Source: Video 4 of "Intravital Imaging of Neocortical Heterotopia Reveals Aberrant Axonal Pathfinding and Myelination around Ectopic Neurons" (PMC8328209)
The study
The authors make layer I heterotopia (clusters of misplaced neurons near the brain surface) in CD1 mice by a needle injection into the cortex during in utero electroporation, then image them in the living animal through a cranial window.

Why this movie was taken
It is part of the calcium imaging of heterotopic neurons. Two confocal time-lapse recordings, one after the other, each of a layer I heterotopion in an awake, head-fixed mouse (label: P55). Heterotopia in these experiments were induced at E15, and AAV-Syn-GCaMP6f was given at P21-P30. Green is GCaMP6f, a neuronal calcium sensor (brighter when calcium rises). Magenta is SCoRe, label-free reflection from myelinated axons. Left panel: SCoRe plus GCaMP6f, apparently a still reference view; right panel: GCaMP6f time-lapse with a clock in seconds. A brief whisker stimulus is given about one minute into each recording; a white circle at the top left of the embedded video marks the stimulus and accompanying movements. Each recording seems to last about 2 min (the second clock ends at 121.37 s). Scale bar 50 µm.

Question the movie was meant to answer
Does calcium in heterotopic neurons change, or not, around a brief whisker stimulus?

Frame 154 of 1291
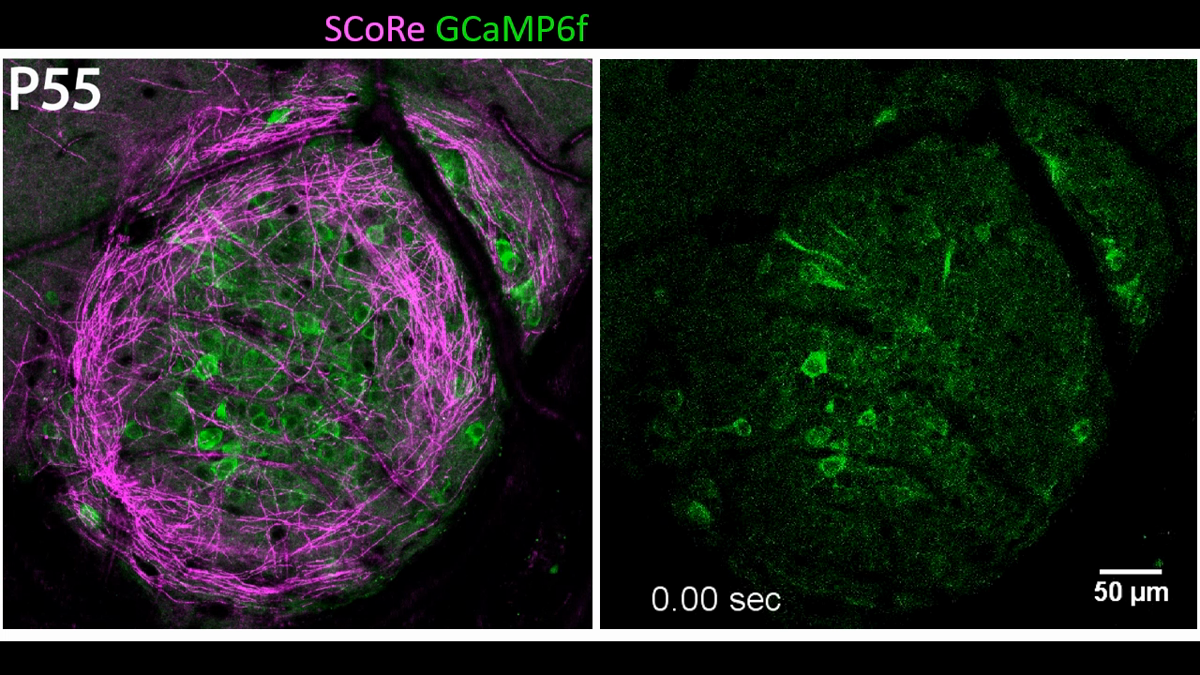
Layer I of the neocortex normally holds few neurons, mostly interneurons, among apical dendrite tufts and long-range axons. Here a ball of misplaced neurons, a few hundred micrometres across, occupies it, probably because the embryonic needle injury let migrating neurons overshoot their proper layers. SCoRe shows myelinated axons wrapping the cluster in a dense belt and crossing its cell-rich core, while vessels, dark in both channels, run along its border. More GCaMP6f-expressing neurons lie across the large vessel, within another axon-rich strip.

When neurons fire, calcium enters through voltage-gated channels, binds GCaMP6f and brightens it within tens to hundreds of milliseconds; the signal then decays as calcium is cleared. In normal mice, whisker deflection reaches barrel cortex through brainstem and thalamus, and arousal and movement also modulate cortical activity. The stimulus, about a minute away, asks whether activity in these neurons changes with such input.

At 0 s the cluster is at its pre-stimulus baseline. A handful of somata stand out as rings, since the sensor is largely kept out of the nucleus, and a few processes, probably dendrites, are also bright; most neurons and the neuropil are dim. One frame cannot separate active cells from strong expressers or cells with chronically high calcium; only changes over time can.

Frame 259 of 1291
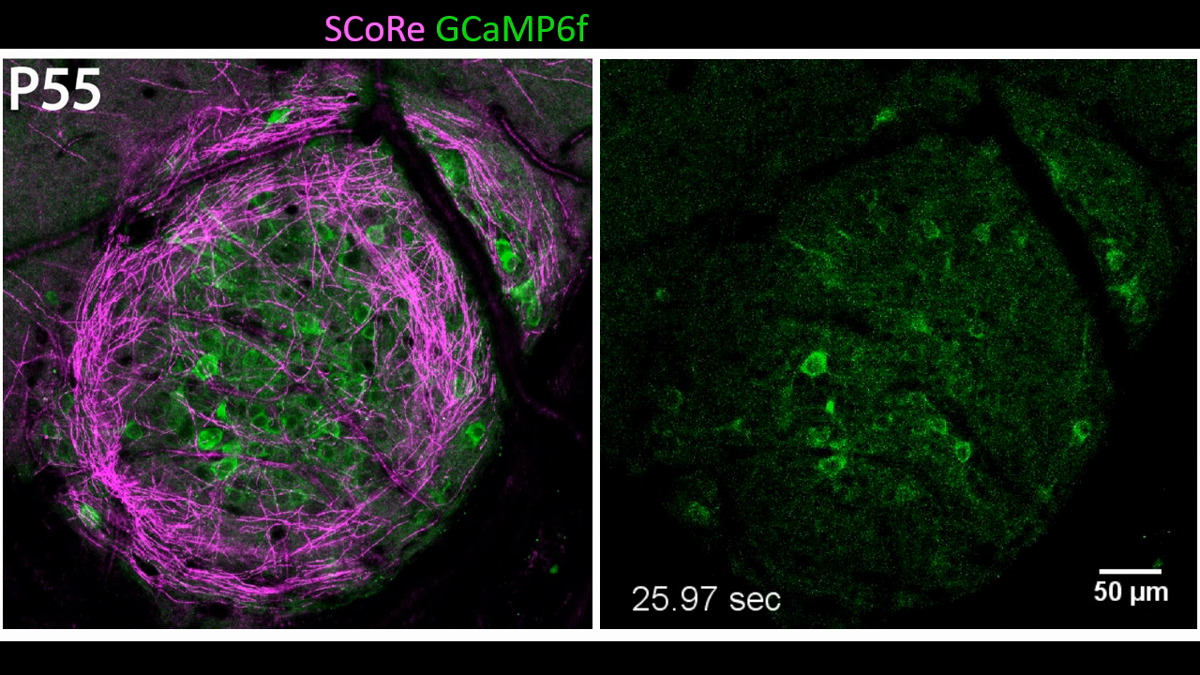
The heterotopic neurons are active on their own, well before the whisker stimulus, and they fire at different times. A soma in the lower core that was bright at 0 s is dim by about 5 s and stays so, while another nearby lights up as a clear ring by 26 s. The brightest neuron fills in near 9 s, falls back to a ring, then brightens again, as expected if bursts of spikes reload it with calcium between periods of clearance. A neuron at the cluster's left edge lights up with its process for about a second at 18 s. The bright upper-core processes fade within 5 s, so their initial brightness was at least partly calcium, not just expression.

From about 12.7 s the neuropil also brightens in short, weak episodes: first mainly in the upper core, by about half, then near 15 to 17 s, and near 22 s mostly in the axon-rich strip across the large vessel. Somata there and outside the cluster near the vessel junction join some of them, and the signal is low again by 25 s. These patchy lifts could be shared input, perhaps arousal, reaching different parts at different strengths. The tissue stays in place throughout, so drift does not explain them. Several somata stay steadily bright; those cells may be strong expressers or have high resting calcium.

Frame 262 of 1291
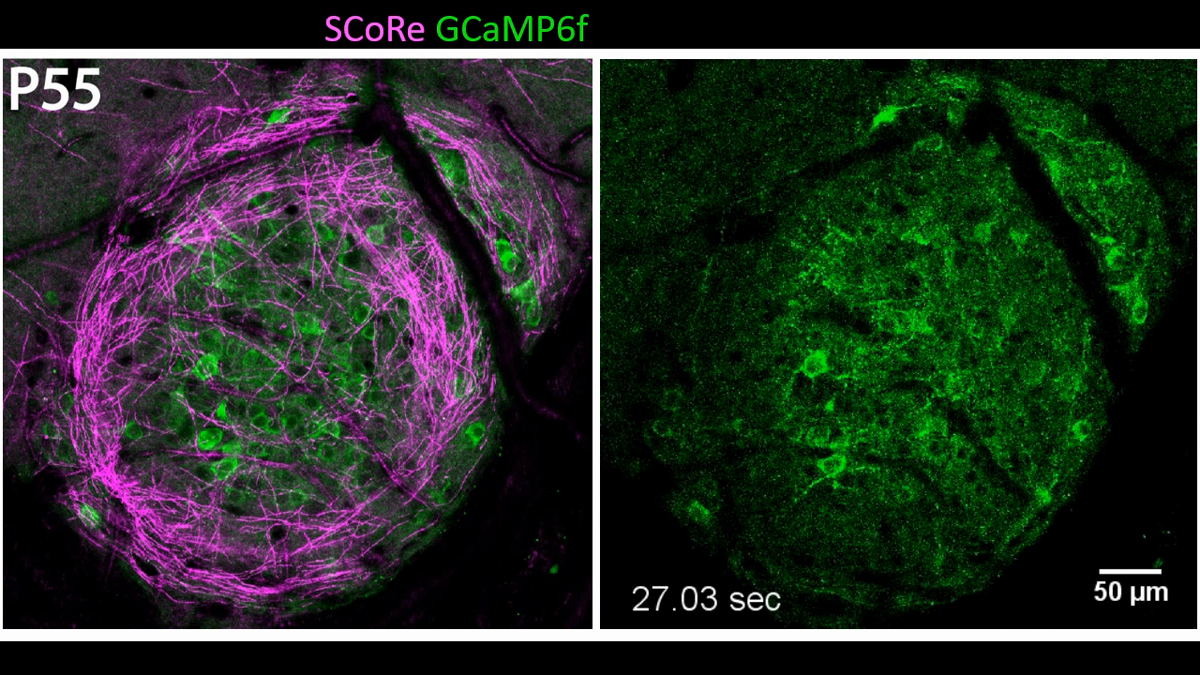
Within about a second, calcium rises together across the heterotopion, the axon-rich strip beyond the large vessel and the tissue outside the belt, roughly half a minute before the whisker stimulus is due. The increase is strongest in the neuropil, the mesh of dendrites and axons between somata, which reaches roughly 1.6 to 2 times its resting level, with patches in the upper and central core. A neuron outside the cluster near the vessel junction fills in and shows a process, and a lower-core soma now shows branching, probably dendritic, processes. The brightest ringed neuron changes little at first, so the cells are not all responding equally.

Such speed and spread suggest shared synaptic input, perhaps with arousal or spontaneous movement. This rise is stronger and wider than the patchy lifts before it. The cluster and its vessels keep their position and outline, so a shift of the focal plane does not explain it. The lower-core ring that lit up at 26 s is already gone, which fits a brief burst of that cell, and other faint rings are harder to see against the brighter neuropil.

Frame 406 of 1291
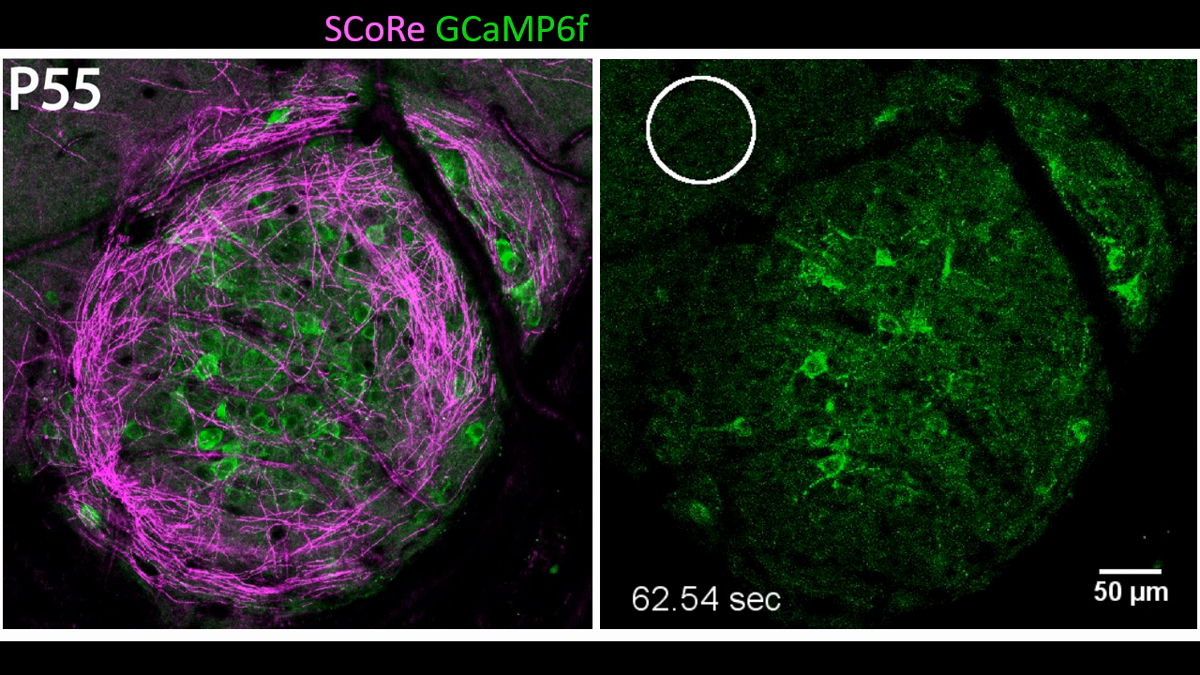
Calcium rises across the heterotopion with the whisker stimulus: the mark reads "Stimulus" from 59.9 to about 61 s, and by 60.4 s the neuropil is up by about a quarter to a half throughout, in the strip beyond the large vessel and outside the belt. By 62.5 s processes and several somata in the upper and central core are bright, the lower-core neuron shows its branches again, and the brightest neuron has not yet filled. The tissue has not moved and the processes were faintly visible in place before, so displacement is not the cause. Sensory input, arousal or movement could drive this.

The preceding half minute was not quiet. After 27 s the brightest neuron and a right-central neuron filled about half a second behind the neuropil, then all faded by 30 s. At 41 to 42 s, with nothing marked, a second shared rise as wide as the first, about 40 to 95% depending on region, lit the neuropil, the right-central neuron and somata across the vessel, and ended by about 43.5 s. Between these, cells fired singly: the brightest neuron at about 38 and 56 s, and left-edge neurons at 48 and 51 s. From 53 to 59 s the neuropil was steady and low, which makes the onset at the stimulus distinct, although similar rises occur unprompted.

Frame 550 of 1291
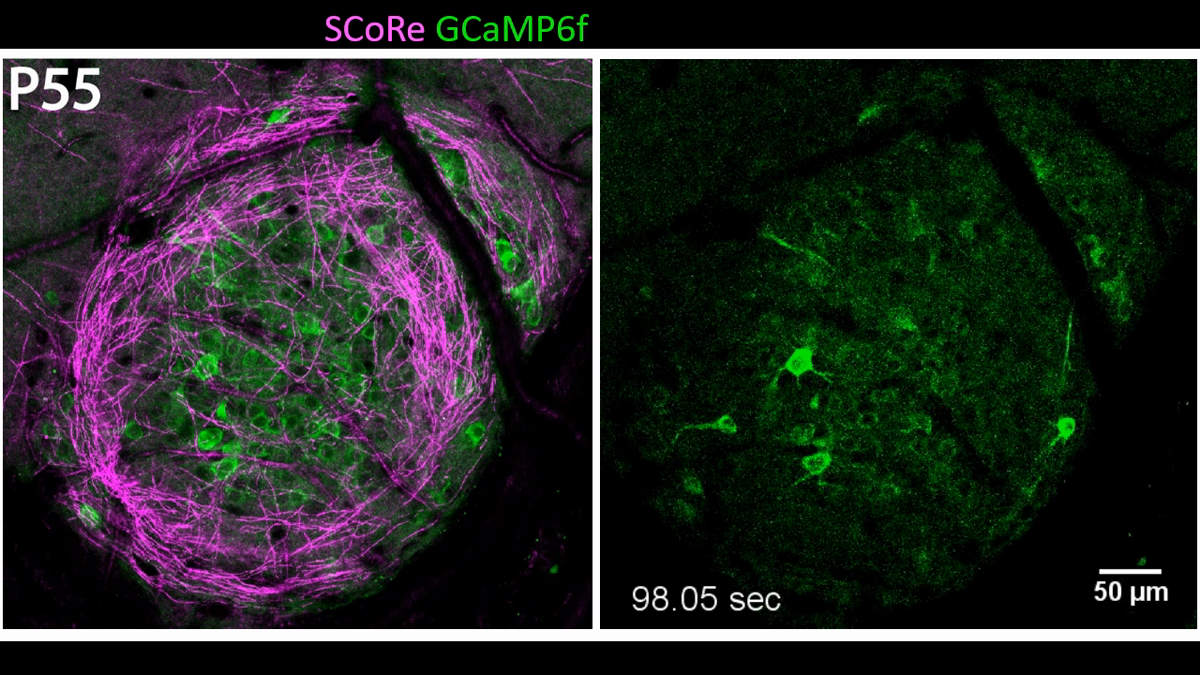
The heterotopion now goes through its broadest calcium rise so far, then returns to sparse, cell-by-cell activity. The neuropil climbs in waves, near 64, 68 and 71.5 s, to two to two and a half times its resting level inside the cluster, across the large vessel and outside the belt, as many somata and processes brighten. A neuron outside the belt's lower-left edge fills from about 64 s with a long process along the belt and stays full for more than ten seconds. The brightest neuron fills by 66 s, so its earlier silence was only a delay, and the lower-core neuron is fullest near 74 s. This points to widespread synaptic drive. The mark, empty after the one-second stimulus label, lasts to about 87 s and presumably flags movement, so touch, arousal and motor signals cannot be separated. The tissue itself holds still until about 70 s, so displacement does not explain the main rise; it then shifts sideways, by about 11 µm by 86 s, and stays there.

The neuropil falls substantially by 80 s but stays above rest, with smaller waves near 83 and 88 s, and settles only by about 92 s. As the mark ends, the neuron near the vessel junction fills for about a second while a fine process, probably its own, lights up around the cluster's margin for some 300 µm. By 98 s the left-edge neuron and a right-edge neuron, with a process along the belt, fire without the shared rise.

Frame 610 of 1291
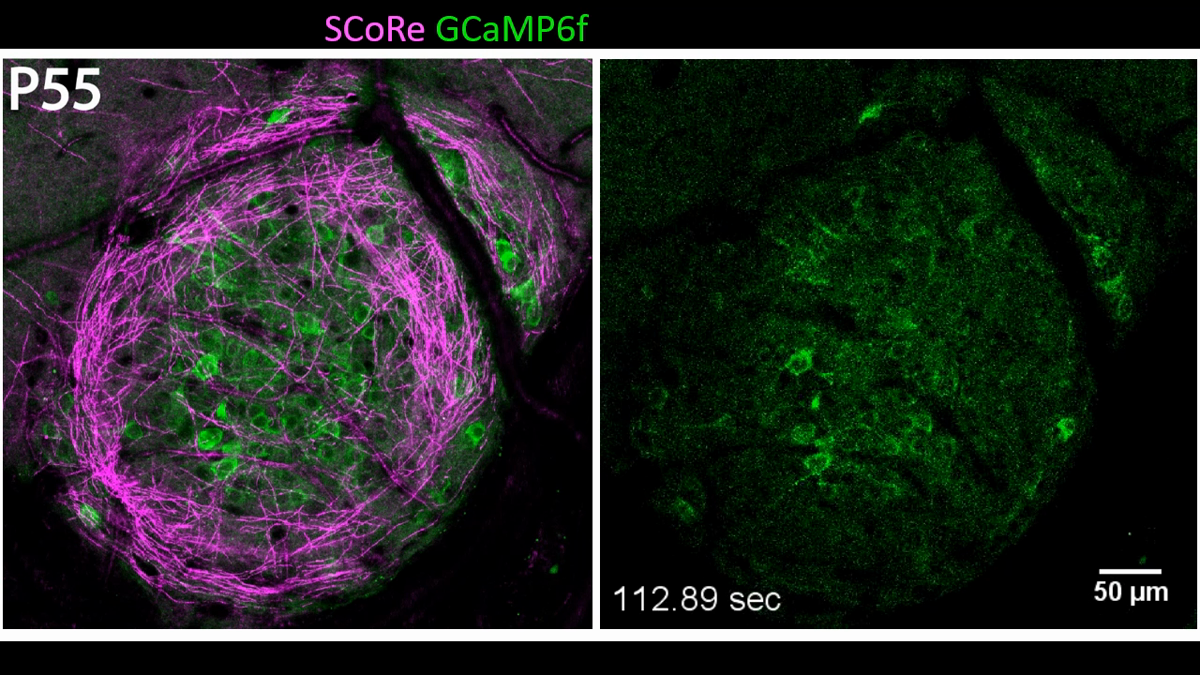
After the stimulus, the heterotopion stays in its sparse state: single neurons fire on their own schedules without a clear shared rise. The brightest neuron is full at 98 and 100 s, with several dendrites radiating from its soma, so calcium is high throughout the cell. It falls back to a ring by 103 s, refills at about 108 to 111 s and is a ring again by 113 s. Such cycles of a few seconds fit separate spike bursts with clearance between them, and they resemble its pre-stimulus behaviour.

The left-edge and right-edge neurons dim by about 103 s and do not join this second burst, which argues against common drive at that moment. The right-edge cell's thin process fades along with its soma, supporting the idea that they belong together.

At 113 s, upper-core processes and some lower-core somata look slightly brighter, but the change is too small to call another shared episode. The whisker period therefore leaves no obvious lasting change in this activity.

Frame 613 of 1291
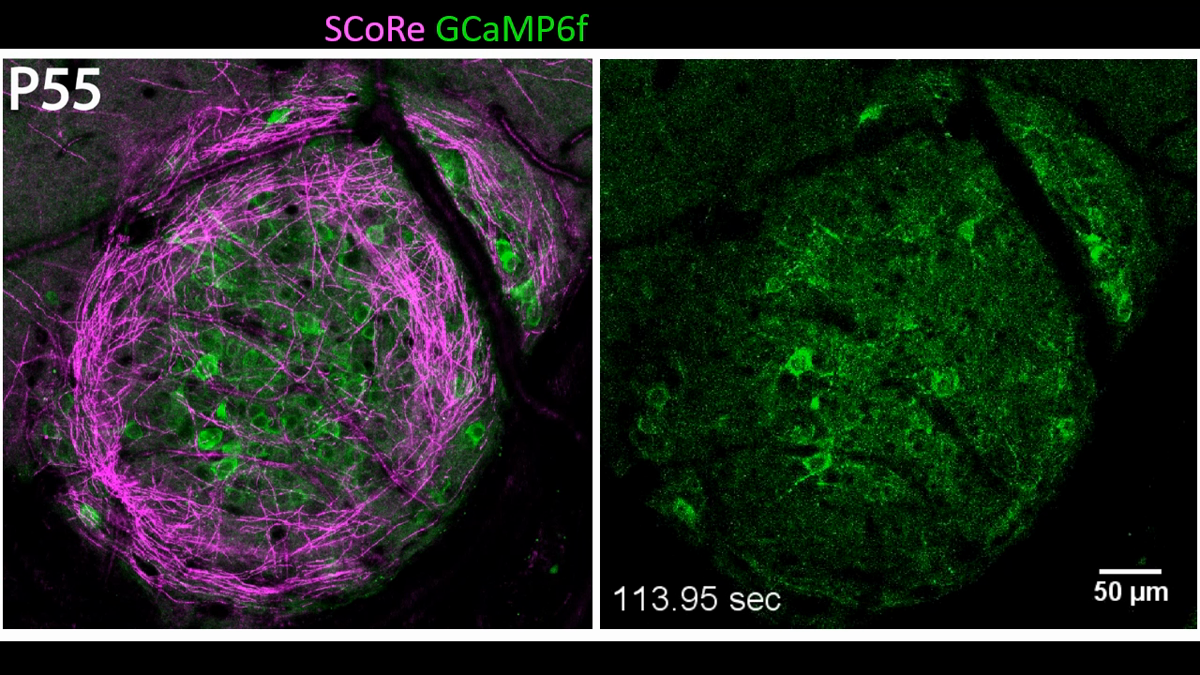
The heterotopion goes back into a shared calcium rise within about a second, with no stimulus marked, so such episodes occur after the whisker period as well as before it. The neuropil rises by roughly a third to two thirds across the core and in the strip beyond the large vessel, where somata also fill, and it brightens outside the belt too. An upper-core neuron near that vessel brightens together with its process, and the brightest neuron fills more. The slight brightening at 113 s, which I called too small to count, may have been the start of this.

The speed and reach again suggest common synaptic drive, perhaps from arousal or spontaneous movement. The ringed soma that brightens in the right-central core sits where a neuron also joined the rises at 27 and 41 s, so it is probably a regular participant. The vessels keep their outline and the tissue stays where it settled, so a change of plane is unlikely. This rise is weaker and much shorter than the one during the whisker period, but because such rises recur unprompted, the stimulus-period one is harder to attribute to touch alone.

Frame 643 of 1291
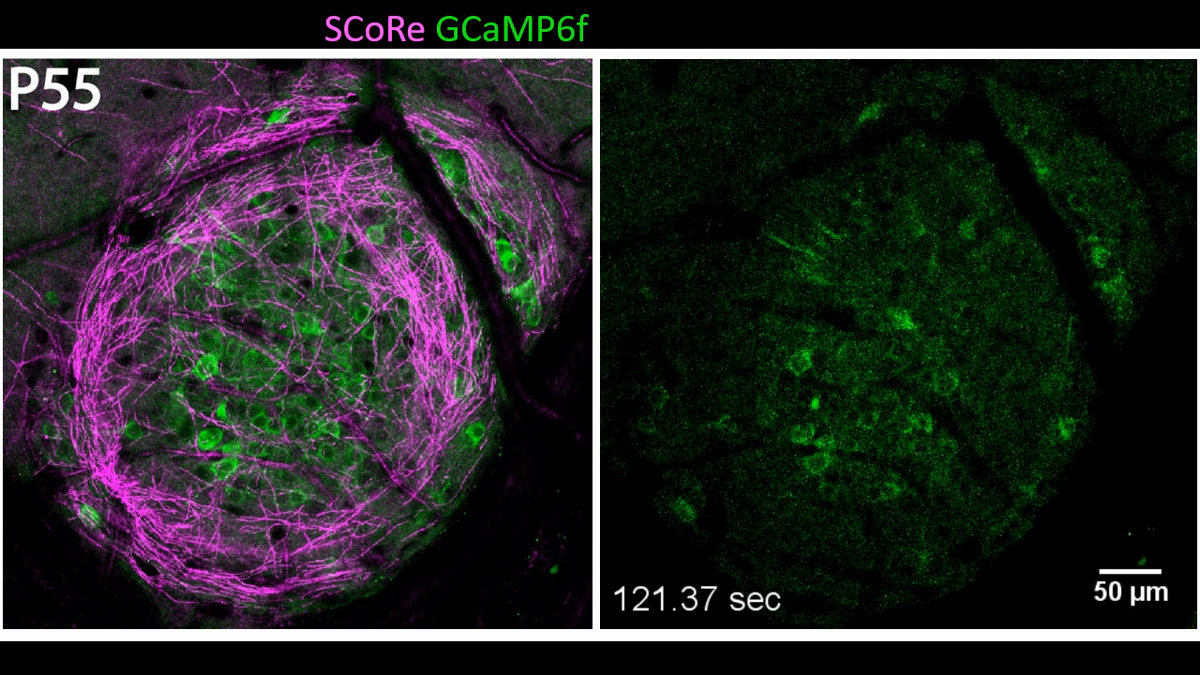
The shared calcium rise collapses over about four seconds, and the heterotopion returns to separate, cell-by-cell firing as this recording nears its end. The neuropil is already falling at 115.5 s and dim by 117.7 s, as expected if common synaptic drive was brief. Upper-core processes and nearby somata peak as it falls, then fade; the tissue holds still, so the different processes that light up in turn probably belong to different neurons.

Single neurons then take turns. A lower-core neuron goes from a ring at 116 s to filled by 117.7 s and is dim a second later, probably one short burst. The right-edge neuron brightens with its thin process at 118.7 s, strengthening the case that they are one cell. The brightest neuron declines from full to a faint ring by 121 s, while a central neuron brightens. With neuropil and neighbours quiet, these look like independent events, so this heterotopion ends in much the same mixed activity as before the stimulus.

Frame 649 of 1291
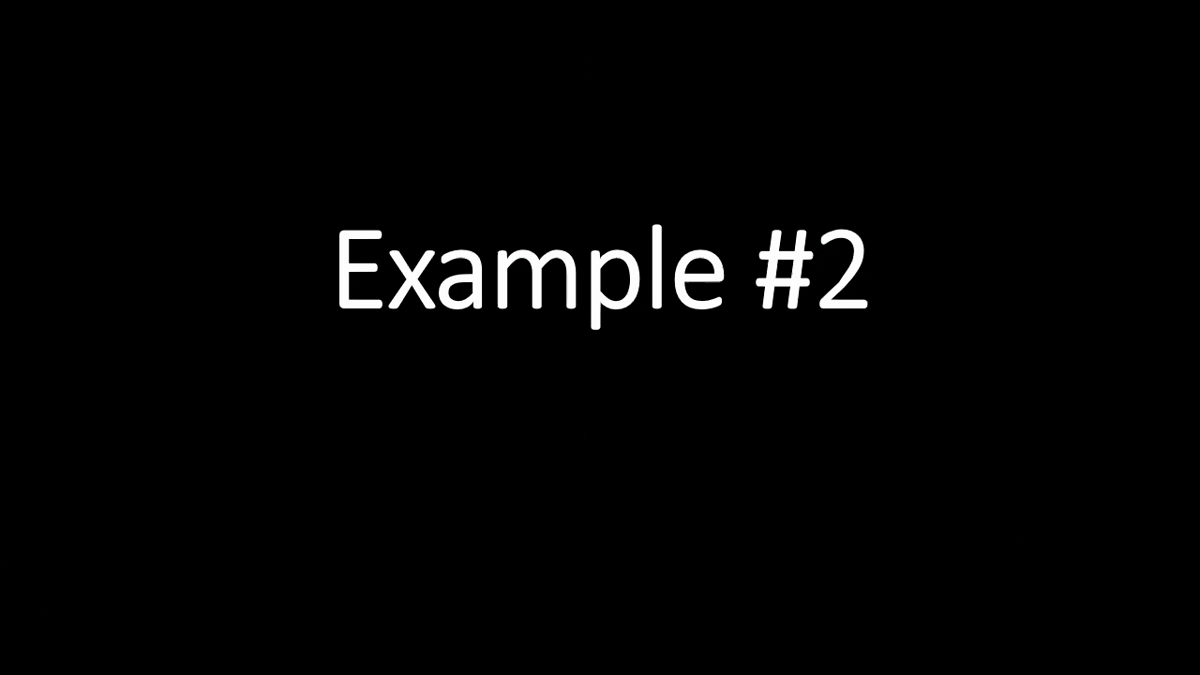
No neurons are in view here: the first recording has ended and a title card introduces the second example, so this interval says nothing about calcium, and the disappearance of signal is not silencing. The first heterotopion was last seen at 121 s with dim neuropil and a few somata still bright.

It leaves a specific question for the second. Its neurons fired individually throughout, with shared rises before, during and after the whisker period; the broadest came during it, but mixed with movement. If the next heterotopion also shows a rise near one minute that exceeds its own spontaneous episodes, a link to the stimulus or the accompanying movement becomes more likely. If it does not, responses may vary between heterotopia, perhaps with their position relative to barrel cortex, their inputs or the animal's arousal.

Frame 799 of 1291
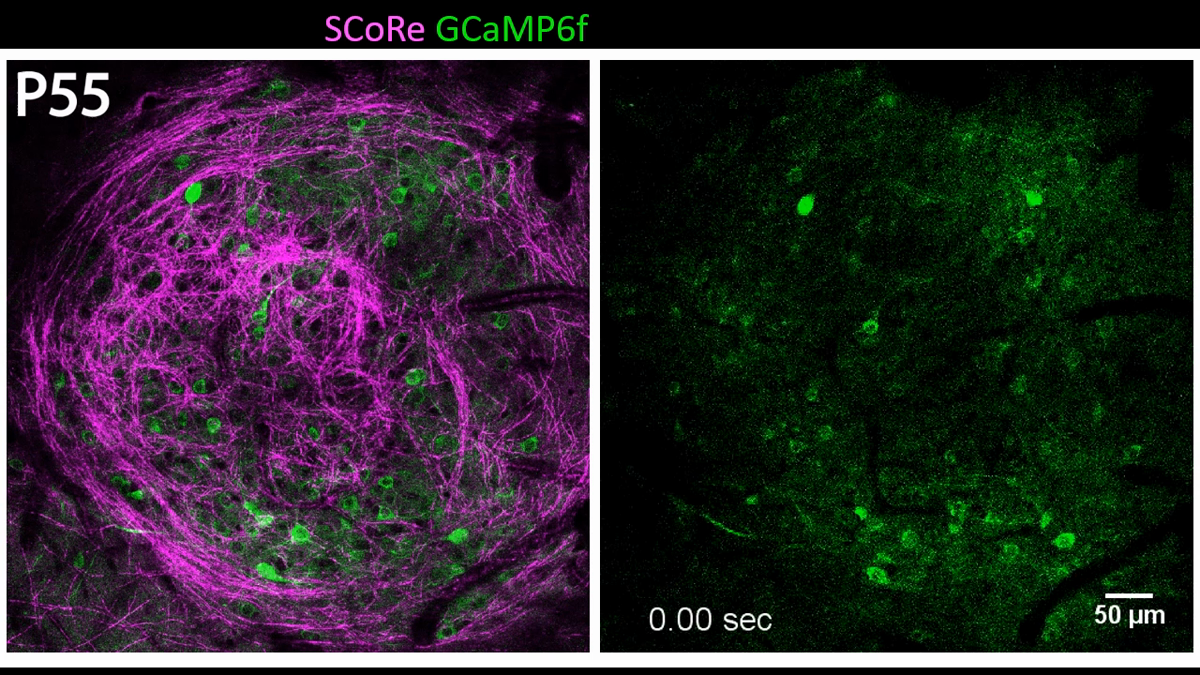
A second heterotopion now starts its own recording, at its pre-stimulus baseline. This cluster is roughly half a millimetre across and nearly fills the field. SCoRe shows myelinated axons curving around it in a thick belt and tangling through its core, where dark, soma-sized gaps probably hold cell bodies without detectable GCaMP6f. The same architecture in both examples suggests that axons routinely organise around these misplaced neurons.

At 0 s only scattered neurons are bright, mostly as rings in the lower part, and the neuropil is dim, so no broad shared rise is under way. One upper-left soma is filled throughout, without a dark nucleus, both here and in the reference view. It may be firing strongly, or it may be overloaded with sensor or calcium, in which case it would barely change later. A short bright process, probably a dendrite or axon, lies at the lower-left margin. Change over the next minute must separate activity from expression.

